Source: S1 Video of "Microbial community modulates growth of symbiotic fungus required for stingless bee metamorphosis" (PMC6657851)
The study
The authors isolate three fungi, Zygosaccharomyces sp., Candida sp. and Monascus ruber, from brood cells of the Brazilian stingless bee Scaptotrigona depilis, grow them alone and together, and test whether they affect one another through small molecules.

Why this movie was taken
It is a time lapse of a co-culture of Monascus ruber strain SDCP1 (a filamentous fungus) and Candida sp. strain SDCP2 (a yeast), both isolated from brood-cell cerumen. Two round dishes are shown side by side. The left dish starts with one colony, on its right side; the right dish has one colony on each side. The dishes are not labelled; the left is probably M. ruber alone and the right the co-culture, with Candida probably the left-hand colony. No stain or fluorescent marker is described. A printed clock runs from 10/22/15 05:57 PM to 10/28/15 10:35 AM, about 137 h. Medium, temperature, frame interval and scale are not stated for this movie.

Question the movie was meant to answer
How do the growth and appearance, including colour, of the colonies change over the days, and do they differ between the two dishes?

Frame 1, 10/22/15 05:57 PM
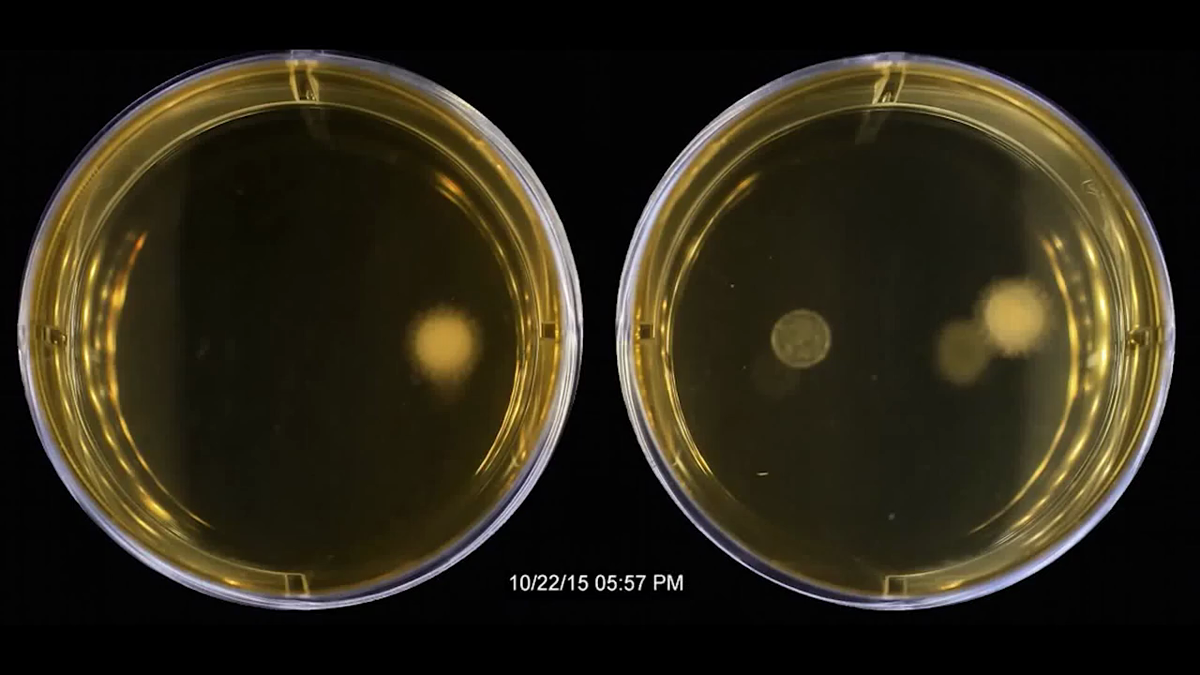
Two fungi from the same bee nest material are set to grow apart or together on nutrient agar. *Monascus ruber* is filamentous: its hyphae extend at their tips and branch, so a colony spreads radially as a mycelium, feeding by secreted enzymes and absorption. In other work, *Monascus* makes polyketide (azaphilone) pigments, often as colonies mature, so colour can report secondary metabolism as well as growth. *Candida* is a yeast whose cells bud and pile up into a compact colony that usually expands slowly. Because the partners in the paired dish start apart, any early effect would have to travel through the agar or air, as diffusing metabolites, volatiles, pH change or nutrient depletion. The solitary colony is the comparison.

At the start, both probable *M. ruber* colonies are already established, small and similar in size, with dense pale centres and feathery margins that fit young outgrowing hyphae. Neither shows strong pigmentation. The solitary colony already looks slightly more orange than the paired one, but its bare agar looks warmer too, so lighting sets a baseline difference that later colour comparisons must exceed. The probable *Candida* colony is a thin, translucent disc with a sharp edge and slightly denser rim, as expected of a yeast spot. A wide stretch of apparently uncolonised agar separates the partners; the dim disc beside *M. ruber* is probably a reflection or shadow, not a third colony. No interaction is visible yet.

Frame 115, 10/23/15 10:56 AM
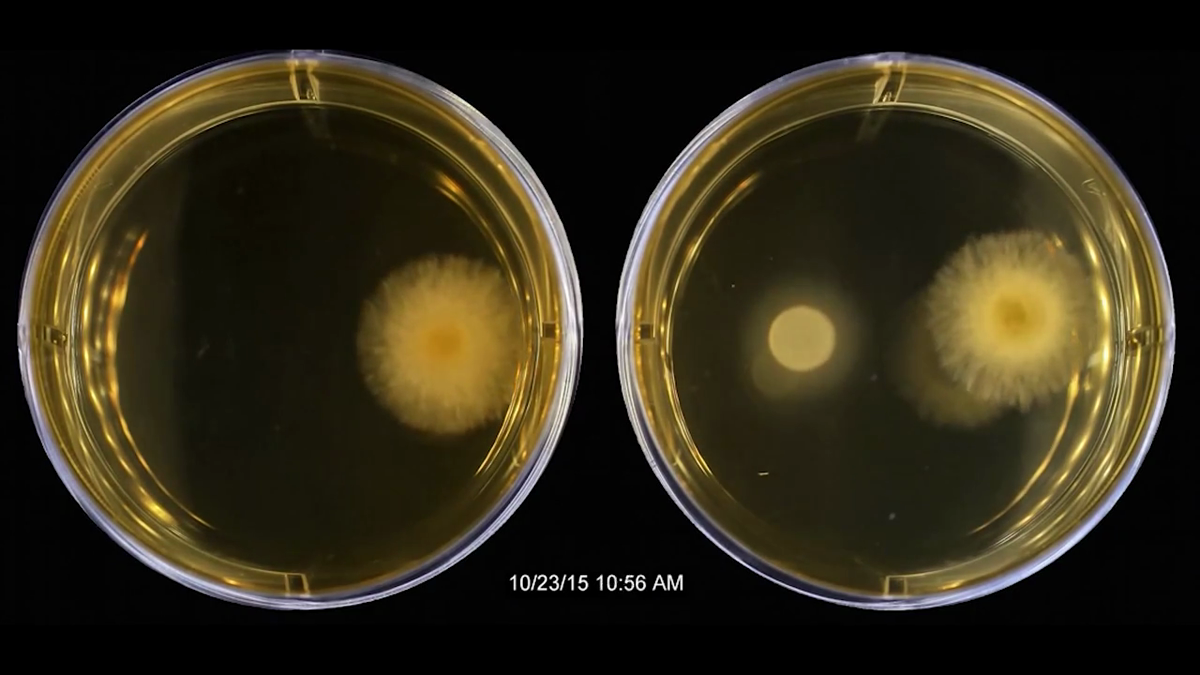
The *M. ruber* mycelium extends outward at a nearly steady pace, more than doubling its diameter in 17 hours. Linear spread fits a filamentous colony, because only hyphae near the margin drive the advance while those behind branch and fill in. The paired colony keeps pace with the solitary one and its margin facing the yeast is not visibly flattened, so *Candida* is not yet clearly slowing it.

The yeast behaves differently: by about 8 hours its translucent film has become opaque, while the disc widens by only about a tenth over the whole interval, as budding cells mostly stack up in place. A faint halo then develops around it, possibly secreted material or altered agar, though scattered light could also cause it.

Both *M. ruber* centres deepen in colour to about the same degree, probably as older hyphae begin making pigment. The solitary colony is the more orange of the two, but by no more than at the start, so this is not yet evidence that the yeast alters metabolism. The dim disc enlarges along with *M. ruber*, supporting a reflection or shadow.

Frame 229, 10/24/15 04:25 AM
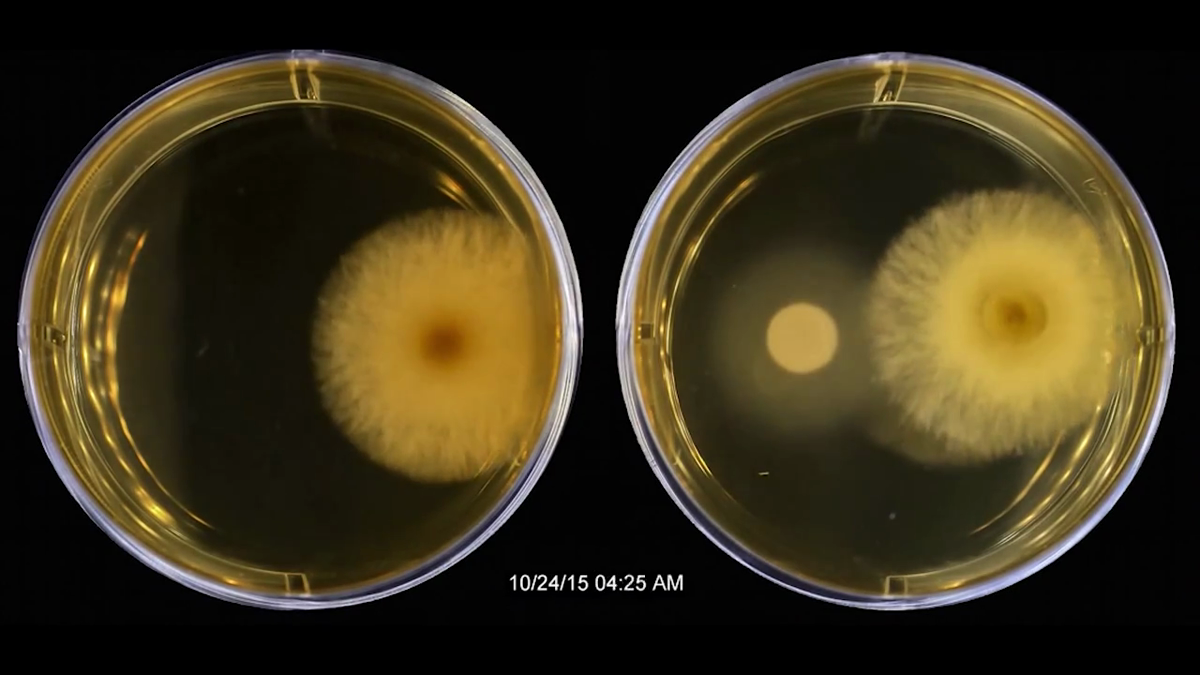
The two *M. ruber* colonies keep spreading steadily, and their cores now begin to differ in pigmentation. Each gains roughly half again in diameter over 17.5 hours, and the paired margin facing the yeast advances at least as fast as the rest, so *Candida* shows no sign of inhibiting hyphal tip growth.

The solitary core deepens to brown-orange, clearly more than the paired core, which stays a small amber spot. This gap now exceeds the one lighting gave at the start. The surrounding mycelium is less telling: it looks orange in one dish and yellow in the other, but has shifted by about the same amount in both. Older hyphae are probably accumulating azaphilones in both, more slowly or in a different mix at the centre of the paired colony. Diffusible or volatile signals, pH or nutrients could shift that balance, and one dish of each cannot separate these from chance.

The yeast disc barely widens, yet its halo grows steadily until its faint outer part reaches the *M. ruber* margin. That outward growth makes scattered light alone less likely and fits secreted material, altered agar or sparse filaments invading it.

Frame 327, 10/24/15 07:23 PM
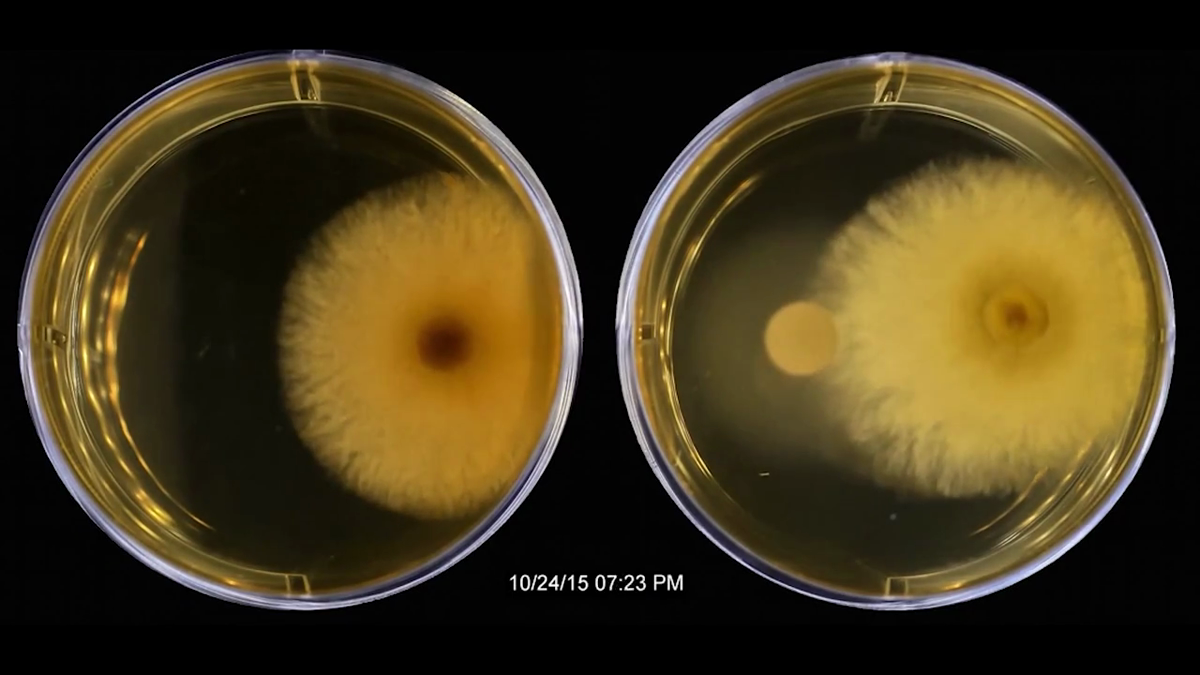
The paired *M. ruber* has now grown into the yeast, and its hyphae advance fastest on that side. Over 15 hours the margin facing *Candida* moves roughly one and a half times as far as the paired colony's flanks or the solitary colony's open side, so the mycelium bulges toward the yeast and touches its disc by late afternoon. The solitary colony also faces open agar but stays nearly round, so free space alone does not explain the bulge. *Candida* therefore shows no sign of inhibiting hyphal growth and may be promoting it, perhaps through secreted nutrients, a pH change or volatiles within its halo. The hazy agar could also make sparse leading hyphae easier to see.

The yeast disc keeps its size and outline at contact, with no clearing zone or visible lysis.

Pigmentation diverges further: the solitary core becomes dark brown within orange mycelium, while the paired colony stays mostly yellow around a small brown centre. This fits delayed or redirected azaphilone production, and the difference began well before contact.

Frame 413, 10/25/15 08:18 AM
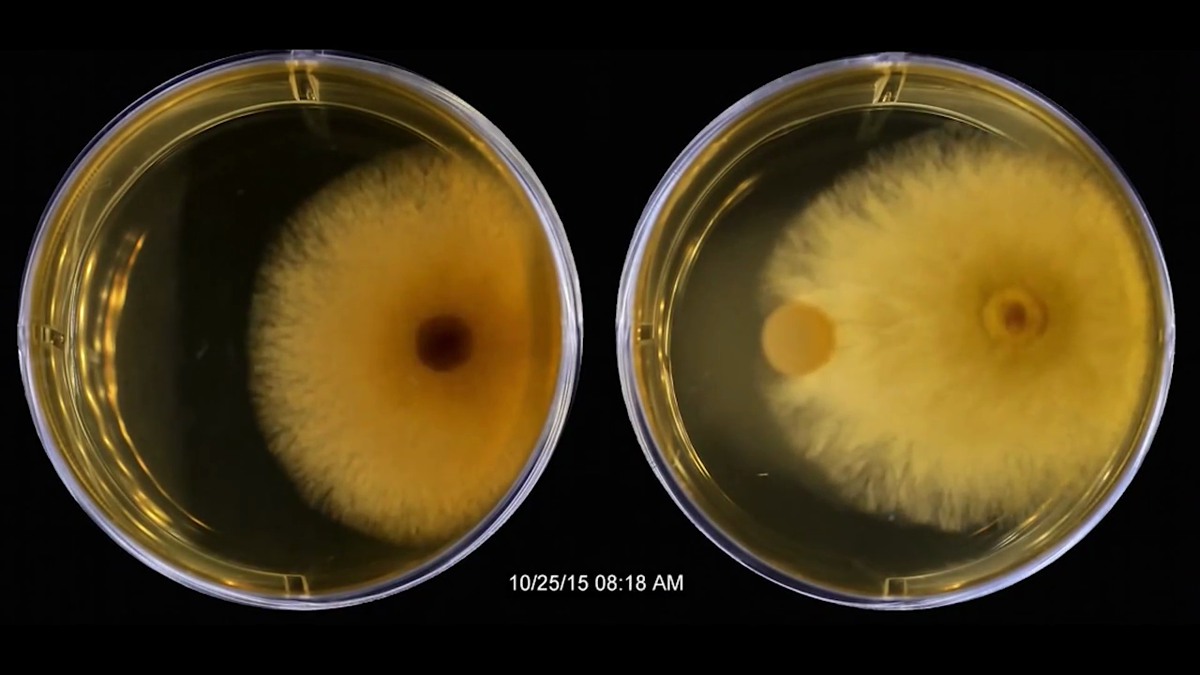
The *M. ruber* mycelium is now flowing around the yeast rather than stopping at it. Over 13 hours hyphae on either side of the *Candida* disc draw level with its far edge, covering nearly twice the distance gained by the paired colony's flanks or the solitary colony's open margin. This strengthens the case for local growth promotion, perhaps by nutrients or altered pH within the halo. It also argues against contact-triggered inhibition of *M. ruber*.

The yeast disc keeps its sharp outline, so there is still no visible lysis or overgrowth, but it has practically stopped widening. Its expansion was already slowing, so contact need not be the cause. From about midnight, its side facing *M. ruber* begins to turn deeper orange than the far side, and the change strengthens by morning. Yeast cells there are probably taking up diffusing *M. ruber* pigment, or pigmented hyphae lie beneath or within them; altered yeast physiology is also possible.

The solitary core darkens to near black-brown within orange mycelium. The paired colony turns amber around its core but remains mostly yellow, and palest near the yeast, where the hyphae are youngest. Pigmentation is therefore proceeding beside *Candida*, though apparently more slowly or with a different pigment mix.

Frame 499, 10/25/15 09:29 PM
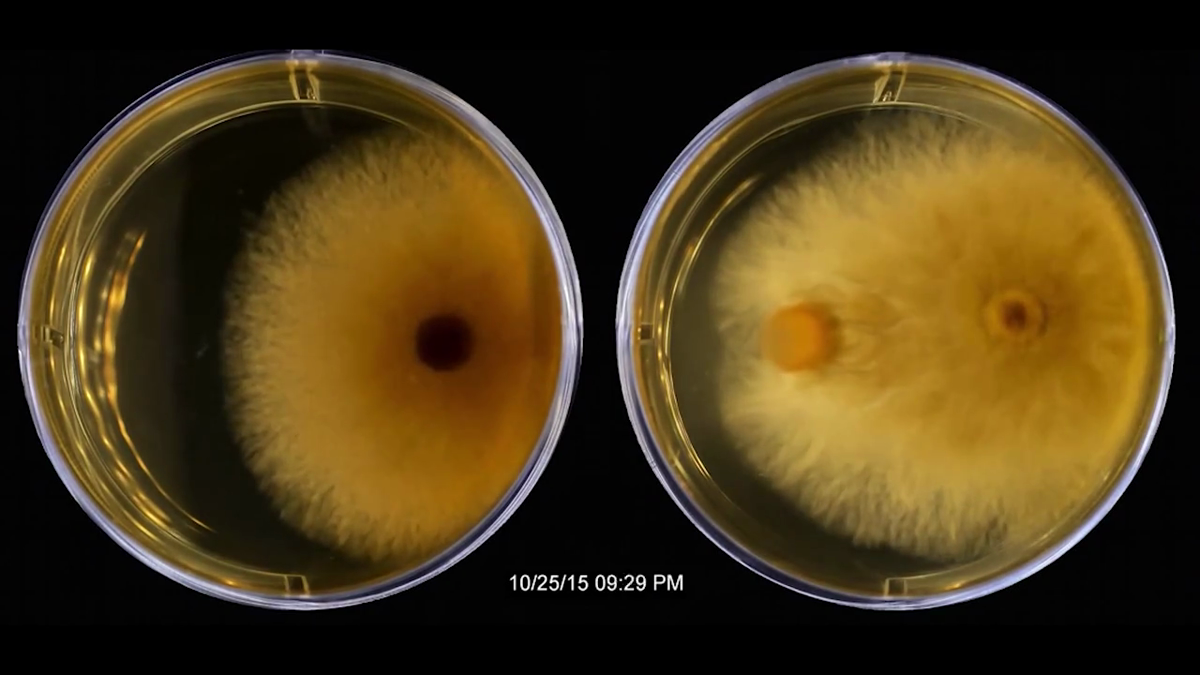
The *M. ruber* mycelium is closing around *Candida*, and the yeast disc changes colour progressively from the contact side. Hyphae on both sides extend well past it, leaving a shallow, hazy notch behind. Over 13 hours they advance about twice as far as the solitary colony's open margin, so growth near the yeast remains favoured even after contact.

Deep orange sweeps across the disc over the day, reaching most of it by evening while the far edge stays palest. That direction fits pigment diffusing from *M. ruber* into the yeast mass, or pigmented hyphae advancing through or beneath it. The disc barely changes size, but its contact edge blurs and gains a dark fringe, so hyphae may be invading there; lysis is not evident.

Next to this edge, the mycelium develops wavy, darker strands, possibly bundled or thinned hyphae. The paired colony's interior turns amber, so pigmentation is maturing, yet its centre stays far lighter than the solitary colony's nearly black core.

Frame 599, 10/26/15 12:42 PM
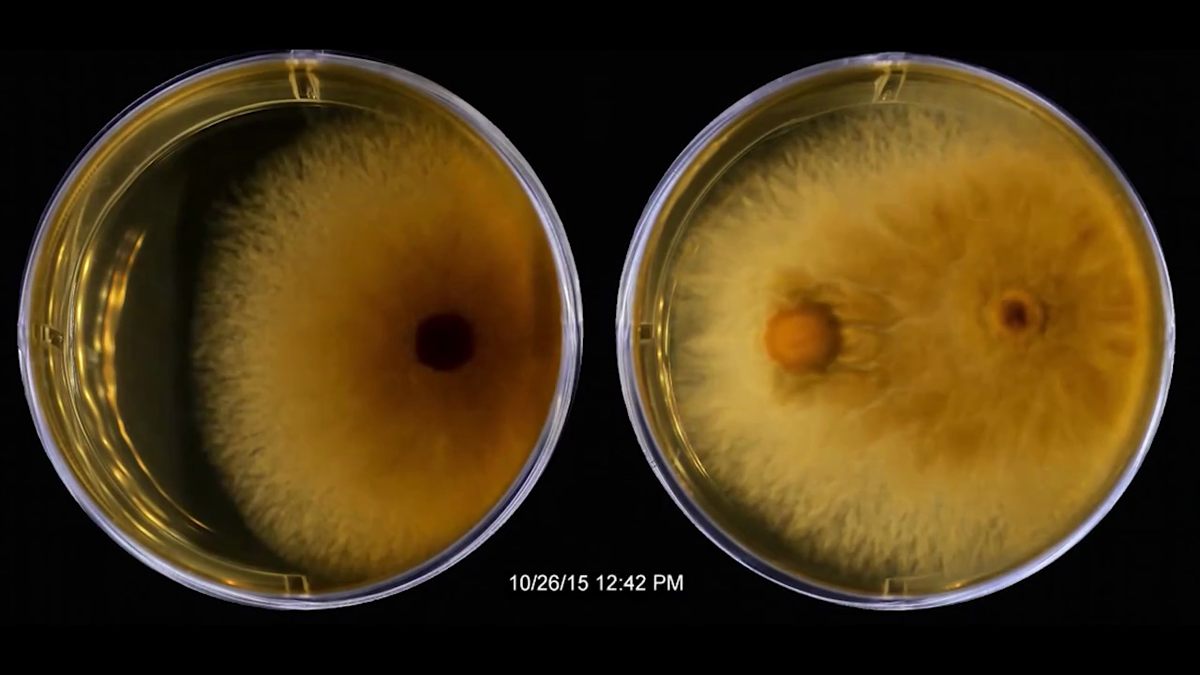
The *M. ruber* mycelium now encloses *Candida* completely. Hyphae from both sides fill the notch behind the yeast within the first five hours, then reach toward the dish wall. Away from that notch, the front beyond the yeast still gains roughly one and a half times as much as the solitary open margin. The growth advantage therefore outlasts the enclosure, though it is smaller than the near twofold difference of the previous interval, perhaps because the stimulus is running out or the wall is near.

The pale far edge of the yeast turns orange by about 02:30 to 05:00 AM, and the whole disc then deepens. Being surrounded by mycelium would let pigment or hyphae enter from every side. The disc still keeps its size and shape, with no visible collapse; cell viability cannot be judged.

From about 05:00 AM, brownish patches spread through the mycelium flanking the yeast, while the amber interior expands and leaves a pale band of young hyphae outside. Pigmentation or local thinning near *Candida* could explain the patches. Pigment-rich brown also spreads outward from the solitary core, so the paired colony still lags or makes a different mix.

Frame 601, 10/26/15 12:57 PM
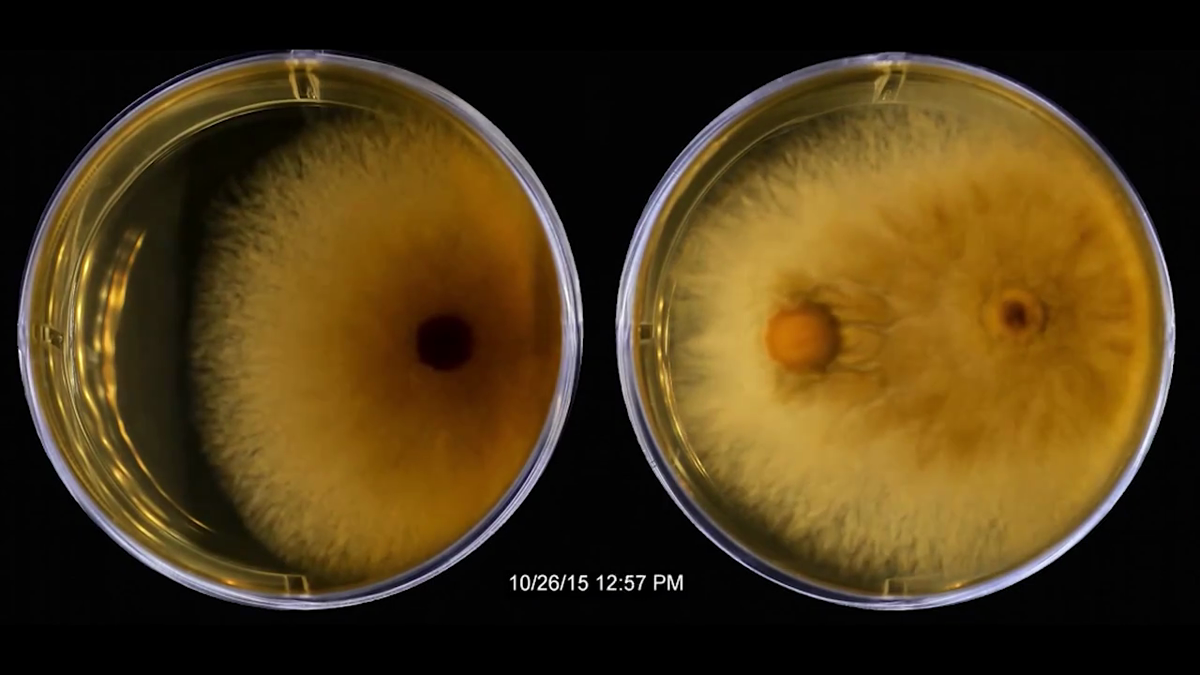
Neither fungus visibly changes in these 15 minutes, as expected for growth and pigmentation that play out over hours. The solitary *M. ruber* front has covered roughly two-fifths of the dish's width in about 91 hours, so its hyphae would advance only about a thousandth of that width here, too little to resolve. The hyphae are probably still extending, but this interval cannot show it.

The enclosed *Candida* disc keeps its outline and orange colour, and the brownish patches and wavy strands beside it stay the same. Contact with *M. ruber* is therefore not causing any abrupt collapse, though slow invasion or loss of viability remains possible. The difference in pigmentation also persists: the solitary core is nearly black within brown-orange mycelium, while the paired colony has only a small dark centre in an amber interior.

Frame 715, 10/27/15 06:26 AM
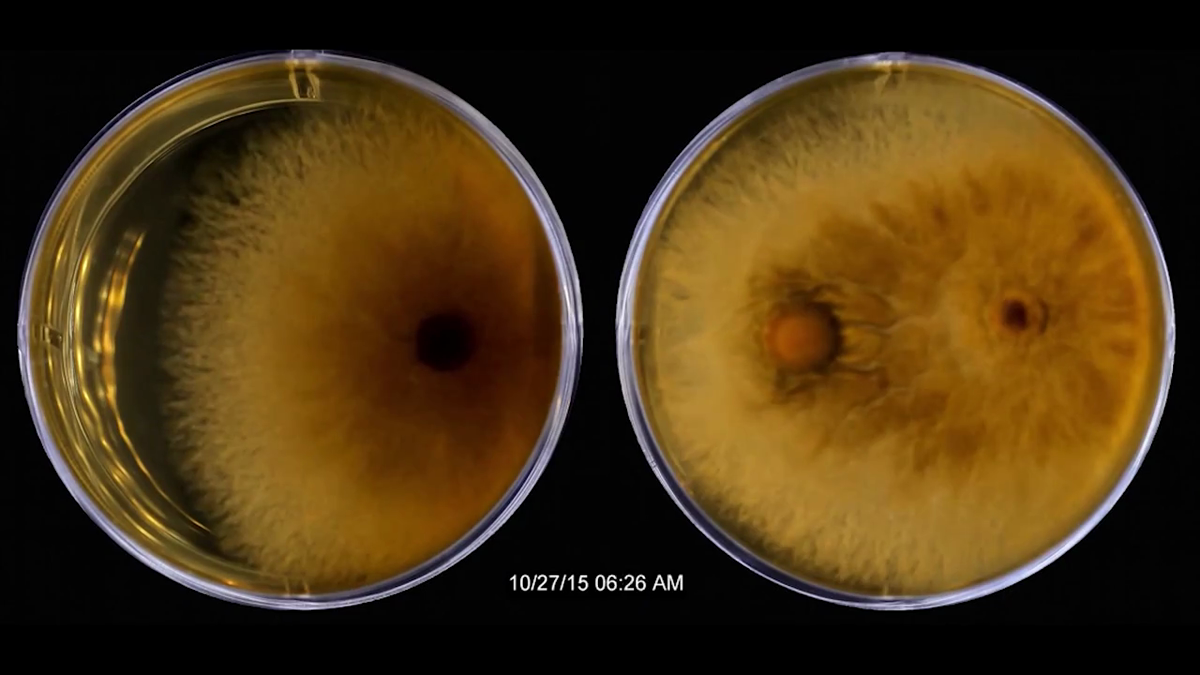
The paired *M. ruber* has run out of open agar behind the yeast, and its activity now shows mainly as maturation. Its hyphae reach or nearly reach the dish wall there, while the amber interior darkens and widens toward the yeast, leaving a paler outer band of younger mycelium.

Around *Candida*, the brownish patches gradually darken and join into a ragged collar, strongest on the contact side and flanks. Weaker brown patches also arc around the paired *M. ruber* centre at a distance, so mycelial age probably contributes to the darkening, but the collar is the darkest part outside that centre. Pigment may be collecting there, or mycelium may be thinning and exposing the dark background through local starvation, inhibition or lysis. The yeast disc deepens to brownish orange but keeps its size, so any invasion is not visibly dismantling it.

The solitary front still advances, covering about a twentieth of the dish width in 17.5 hours, somewhat below its earlier average, perhaps as nutrients fall or the agar dries. Dark brown spreads outward from its core, whereas the paired centre stays small and amber-ringed: the pigment difference has outlasted contact by about two and a half days.

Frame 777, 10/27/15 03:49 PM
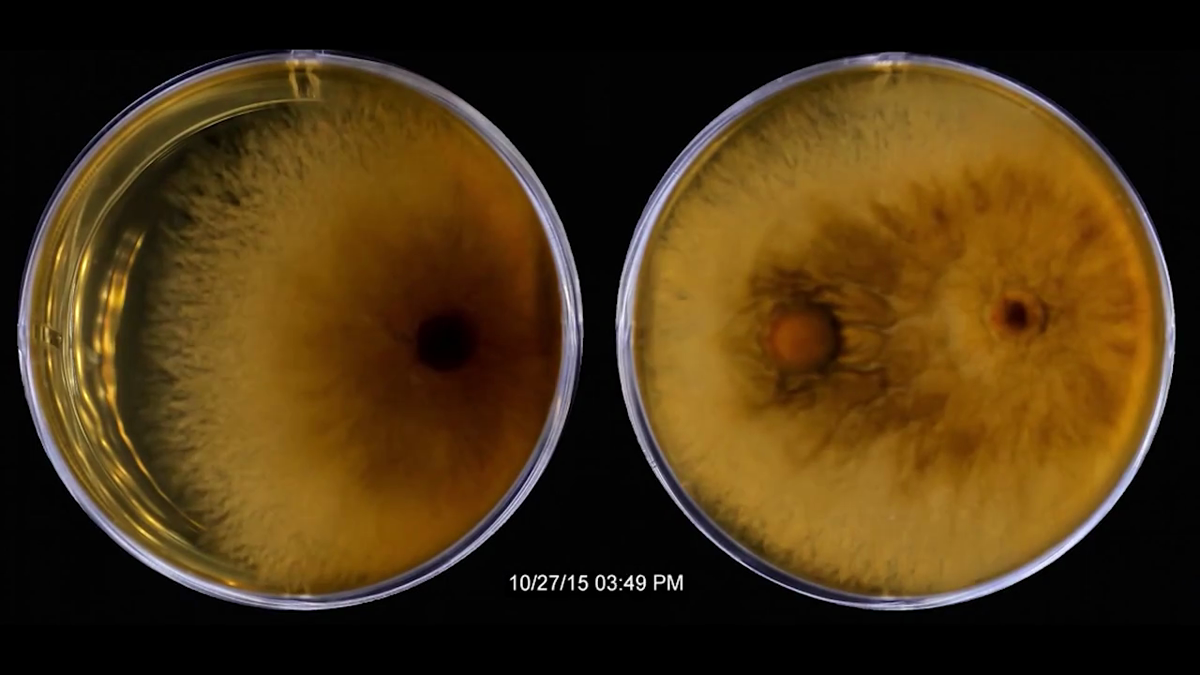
The paired *M. ruber* is now mostly changing in place. Its hyphae thicken the last thin zones along the wall while the mycelium around *Candida* slowly darkens. Over about nine hours the collar deepens on the flanks and contact side, and its weaker shading extends a little behind the yeast, while the older mycelium ringing the paired centre stays pale amber. The effect therefore stays centred on *Candida* rather than simply following mycelial age. The wavy strands stand out more as the areas between them darken, which fits either pigment build-up or thinning by local starvation or autolysis.

The yeast turns slightly redder-brown but keeps its outline, so the collar's darkening is not accompanied by visible breakdown of the yeast mass.

The solitary hyphae still have open agar and advance about 3% of the dish width, close to their recent slower pace. Brown spreads outward behind them across a zone several times wider than the paired colony's small dark centre. That paired centre is itself still slowly widening and deepening, so central pigmentation beside *Candida* is strongly slowed or reduced rather than absent; unequal lighting remains a caveat.

